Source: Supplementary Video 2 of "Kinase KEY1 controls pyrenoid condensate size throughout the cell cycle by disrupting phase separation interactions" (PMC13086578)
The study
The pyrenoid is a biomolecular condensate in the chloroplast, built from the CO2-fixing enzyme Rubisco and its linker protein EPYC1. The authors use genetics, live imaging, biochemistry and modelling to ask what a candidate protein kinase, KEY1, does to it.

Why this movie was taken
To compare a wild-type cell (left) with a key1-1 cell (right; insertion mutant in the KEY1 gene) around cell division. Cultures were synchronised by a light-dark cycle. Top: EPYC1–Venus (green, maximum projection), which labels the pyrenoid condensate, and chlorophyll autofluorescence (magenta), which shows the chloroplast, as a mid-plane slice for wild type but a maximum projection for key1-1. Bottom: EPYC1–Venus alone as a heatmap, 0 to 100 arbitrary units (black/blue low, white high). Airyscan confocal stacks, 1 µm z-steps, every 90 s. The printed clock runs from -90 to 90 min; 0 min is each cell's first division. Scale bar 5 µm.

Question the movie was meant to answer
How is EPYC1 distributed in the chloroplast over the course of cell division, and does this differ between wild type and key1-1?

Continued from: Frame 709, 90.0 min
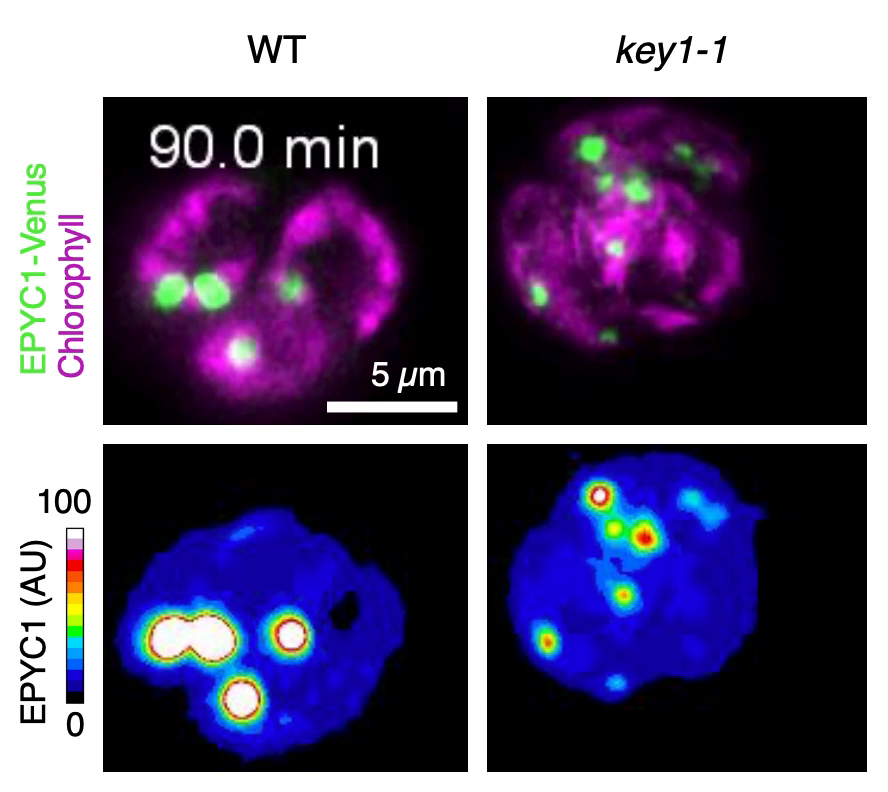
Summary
The linker EPYC1 binds Rubisco through many weak contacts, and the two condense into the pyrenoid in the chloroplast stroma. At -90 min the wild-type cell holds one large pyrenoid. Its stroma brightens slightly by -39 min, and small foci appear elsewhere from about -36 min. The pyrenoid then shrinks quickly, and its remnant breaks into small condensates near the chloroplast furrow at about -12 min. EPYC1 re-condenses into about 13 condensates by 13.5 min. These dissolve into a stromal haze by 25.5–28.5 min and return as more than 20 foci by 33 min. Mainly through ripening, probably, they coarsen to four large condensates by 49.5 min, which remain at 90 min as the small foci fade. Probably each daughter gets one.

The key1-1 cell starts with about seven condensates and ends with about eight. They move, brighten, dim and sometimes appear to split as the chloroplast reshapes, but the stroma stays dim throughout, at about 8–10 units, whereas the wild-type stroma climbs from 10 to about 17 and falls back to 8.

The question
In wild type, EPYC1 goes from one pyrenoid to stroma and many foci, then to four large condensates. The -39, 13.5, 49.5 and 90 min frames show parts of this; the fullest dispersal is near 28.5 min. In key1-1, EPYC1 stays in several uneven condensates before, during and after division, with no visible dispersal.

The movie answers the descriptive question clearly for these two cells. Companion movies of the study agree: Rubisco also stays condensed in a dividing key1-1 cell (Supplementary Video 3), and EPYC1 and Rubisco disperse together in a wild-type cell (Supplementary Video 4). The movie answers only partly what KEY1 does: there is one cell per genotype, no rescue, and no measure of phosphorylation or kinase activity. Other work reports that KEY1 phosphorylates EPYC1 and that very high phosphorylation dissolves the condensates (PMC13419457), which fits but is not shown here. The abnormal starting state at -90 min also complicates the division comparison, and saturation hides changes inside bright condensates.

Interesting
First, wild-type EPYC1 disperses twice, around first division and again near 28 min. The roughly 40 min spacing is close to the 30 min reported for each Chlamydomonas division round (PMC9448001), and the wild-type cell in Supplementary Video 4 disperses repeatedly too. A kinase-phosphatase cycle might be tied to each round; I am confident of the dispersals, not the cause. Tracking a division marker with EPYC1, and sampling its phosphorylation in synchronised cultures, would test this.

Second, new foci form while the old pyrenoid persists, whereas ripening would normally favour the large drop. Local differences in EPYC1 phosphorylation might allow this. I am fairly sure of the order, unsure of the cause. Photoconverting pyrenoid EPYC1 would show whether it supplies the foci; phosphosite mutants would test the mechanism.

Third, key1-1 condensates do not coarsen to one in 180 min, though wild-type foci coarsen to four in about 15 min. KEY1 is thought to speed exchange of EPYC1 and Rubisco with the stroma and so allow ripening (PMC13419457); slow exchange would explain the persistence, but altered material or membrane barriers could too. I am fairly sure of the persistence, unsure of the cause, since turning and depth affect brightness. Photobleaching recovery and electron tomography could distinguish these explanations.

